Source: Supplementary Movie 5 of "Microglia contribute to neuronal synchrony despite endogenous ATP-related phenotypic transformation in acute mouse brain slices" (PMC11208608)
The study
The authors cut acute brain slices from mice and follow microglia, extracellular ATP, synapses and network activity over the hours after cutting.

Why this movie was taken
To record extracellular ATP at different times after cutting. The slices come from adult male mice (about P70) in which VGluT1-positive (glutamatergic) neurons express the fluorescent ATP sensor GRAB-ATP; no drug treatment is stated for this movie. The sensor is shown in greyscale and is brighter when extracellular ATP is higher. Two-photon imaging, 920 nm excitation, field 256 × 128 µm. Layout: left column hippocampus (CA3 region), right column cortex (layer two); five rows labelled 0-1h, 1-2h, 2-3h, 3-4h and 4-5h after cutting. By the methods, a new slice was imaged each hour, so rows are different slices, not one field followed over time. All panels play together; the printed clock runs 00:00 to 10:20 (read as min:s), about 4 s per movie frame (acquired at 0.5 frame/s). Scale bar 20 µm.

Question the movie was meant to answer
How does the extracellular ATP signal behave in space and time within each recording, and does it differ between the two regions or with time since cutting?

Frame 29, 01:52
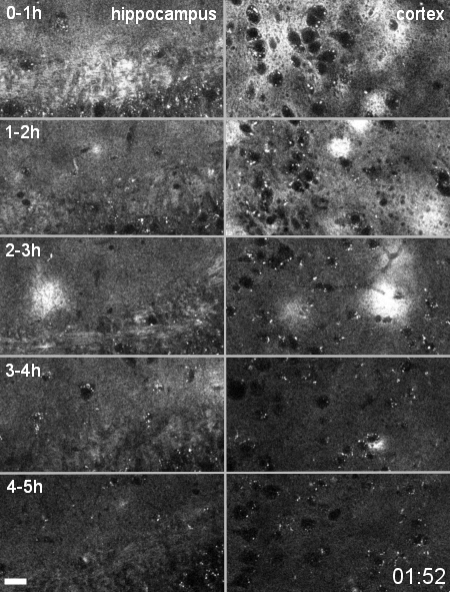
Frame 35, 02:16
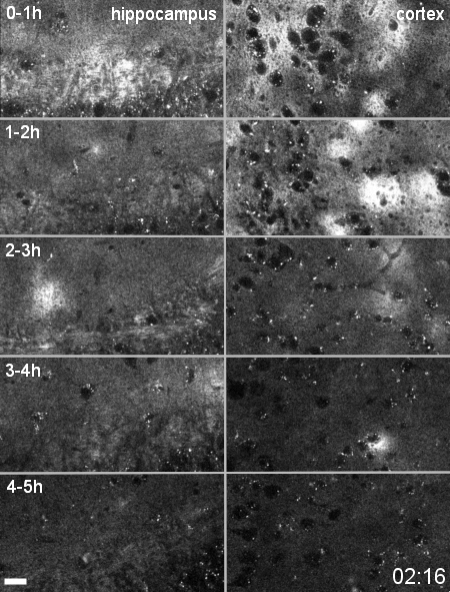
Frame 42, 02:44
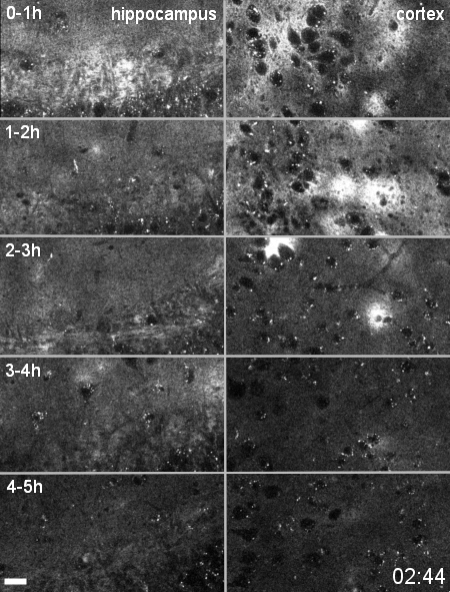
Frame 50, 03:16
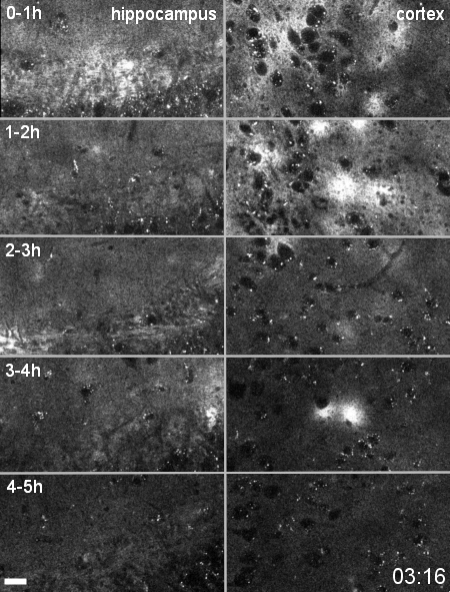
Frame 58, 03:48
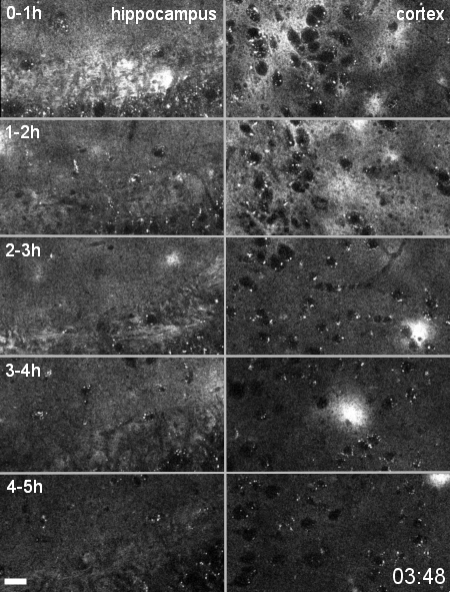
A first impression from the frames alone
Reused ATP sources often come back longer or stronger than the first time. Beyond simple reuse, the second release is often the bigger one. By eye, in the 1-2h cortex a lower-edge site beside somata glows around 02:04-02:20, is mostly faded by 02:36, then holds for about three minutes from 04:00. An upper-edge site glows around 03:16-03:32 and a source at nearly the same place is sustained from 06:24 to the end. The clustered somata burst for tens of seconds at 05:00, then for over a minute from 08:00. The notes add 2-3h CA3 (about one minute from 01:20, then over three minutes from 04:20), 2-3h cortex (weak at 08:04, sustained from 08:44), 3-4h cortex (01:24, then stronger at 01:52) and 4-5h cortex (02:36, then 03:28). At least one site does the opposite (4-5h cortex, 05:52 then 06:24). Inference: some sources may be progressively failing cells (transient leak, partial reseal, larger leak) or may sensitise, rather than firing independently each time.

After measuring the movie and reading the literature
Repeat ATP bursts are not reliably bigger
In cut mouse brain slices some spots release ATP more than once, and a few come back longer, but across 48 repeat pairs the later burst was stronger in only 20, so the bigger-second-time pattern is not a rule.

The claim needs two tests that cannot be run here: dye entry to show failing cells, and z-stacks to show that a repeat comes from the same depth. The test that could be run, first versus later events at one place, came out against a general rule.

Cut brain slices show focal bursts of extracellular ATP. The first reader saw that where bursts recur, the second is often longer or stronger. Lateral drift is under 3 µm, though the focal plane or tissue changes strongly, so repeats can be paired in the image plane.

The examples are mostly there. Placing each burst where it first rises, five of the seven named pairs lengthen: CA3 64 to 148 s, clustered somata 32 to 76 s, lower edge 12 to 144 s, upper site 16 to 180 s, and 2-3h cortex 32 to at least 92 s. The 4-5h cortex site is stronger but shorter. The 3-4h cortex pair is two sources 24 µm apart. CA3 is weaker the second time, so longer is not always stronger. I first misjudged the 2-3h cortex pair, and re-measuring corrected it.

But the opposite is as common. Of 48 repeat pairs, the later burst was higher in 20, longer in 16 of 43 and larger in 23; within 5 µm the later burst was weaker (9 of 27 higher, p=0.01). An independent blob census gave 15 of 32, 15 of 31 and 16 of 32 for integral, duration and peak, with good power for a two-fold rise in duration or peak but not in integral. An early apparent bias came from clock digits. In Movie 6, 21 of 53 later bursts were higher and 25 of 53 longer. Movie 7's selected crops hold two growing repeats, both under drug, and one shrinking.

Reuse of sites is real, 14 pairs within 5 µm against 6.0 by chance. What is seen is reuse with wide variability; what is inferred is that long second events attract the eye in sampled stills. Cell failure or sensitisation is untested at single sites and unsupported as a rule; the sensor sits on neurons, so the releasing cell is unseen. A slight weakening of repeats is possible but not claimed.

The source paper reports burst properties and classes. Suppl. Fig. 4 plots repeats in single traces, one with a smaller second peak, but I found no analysis of order. The nearest other work opened does not report it in the passages read.

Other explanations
(1) Progressively failing cells (leak, reseal, larger leak). Deciding test, membrane-impermeant dye or longer imaging, cannot be run. For: somata ROI rises weak, strong, strong-and-longer; one AZD crop grows over three episodes. Against: no bias over 48 and 53 pairs; CA3 weaker second time; within 5 µm later events are weaker. As a rule about 3%; at single sites about 10%.
(2) Sensitisation by ATP-induced ATP release. For: the paper suggests ectoATPase block may maintain or enhance flashing. Against: same counts. About 4%.
(3) Fatigue or depletion, the opposite rule. For: 9/27 and 16/49 later events higher within 5 µm, p=0.01 or less. Against: not clear at 10 µm for the 25 and 40 thresholds, baseline/sensor signal also falls, several tests run. About 15%, not claimed.
(4) Focus drift. For: correlation loss without lateral shift. No z-stacks available, so cannot be tested; likely affects some pairs.
(5) Neighbouring sources. Shown for 3-4h cortex 01:24/01:52 (24 µm); contaminates 2-3h and 1-2h cortex sites.
(6) Slower clearance with time. Against: blob duration does not rise with time of event peak (Spearman -0.16, p=0.05).

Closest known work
Nearest: PMC11208608 (source, opened): the same events, wide variability, single ROI traces with repeats; does not compare first and later events. What is left as new is only a negative result on order.
PMC10830686 (review, opened by keyword): diverse spontaneous GRAB-ATP events (Hatashita 2023) and LPS-induced localized events about 10 µm across (Wu 2022); no order effect in the passages read.
PMC8307140 (review, opened by keyword): ATP release through pores that reseal versus permanent poration, under ultrasound; mechanism analogue only.
PMC7398694 (opened, no keyword match).
PMC5702060 (Ca2+ puffs at fixed sites; search abstract only, not opened).
Primary in vivo ATP-flash papers were not found by search.

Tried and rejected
My first reading that three of seven named pairs were different sources was too strong: for 2-3h cortex I had measured the window before 08:04; re-measured at 08:04 it is the same site within about 8 µm. Lower edge and 4-5h cortex also coincide by onset position, although blob centres were 15.6 and 30 µm apart. The blob census can merge events close in time, hence the onset census. A check favoured later events (20/30; peak over baseline p=0.02): clock digits counted as repeats; even after masking, a ratio to falling baseline would rise by itself. A check Movie 6 pairs swamped by clock (140 in P20 cut), redone in a check. A check script failed. Distant ordered pairs decline (integral x0.67, n=1236 non-independent).

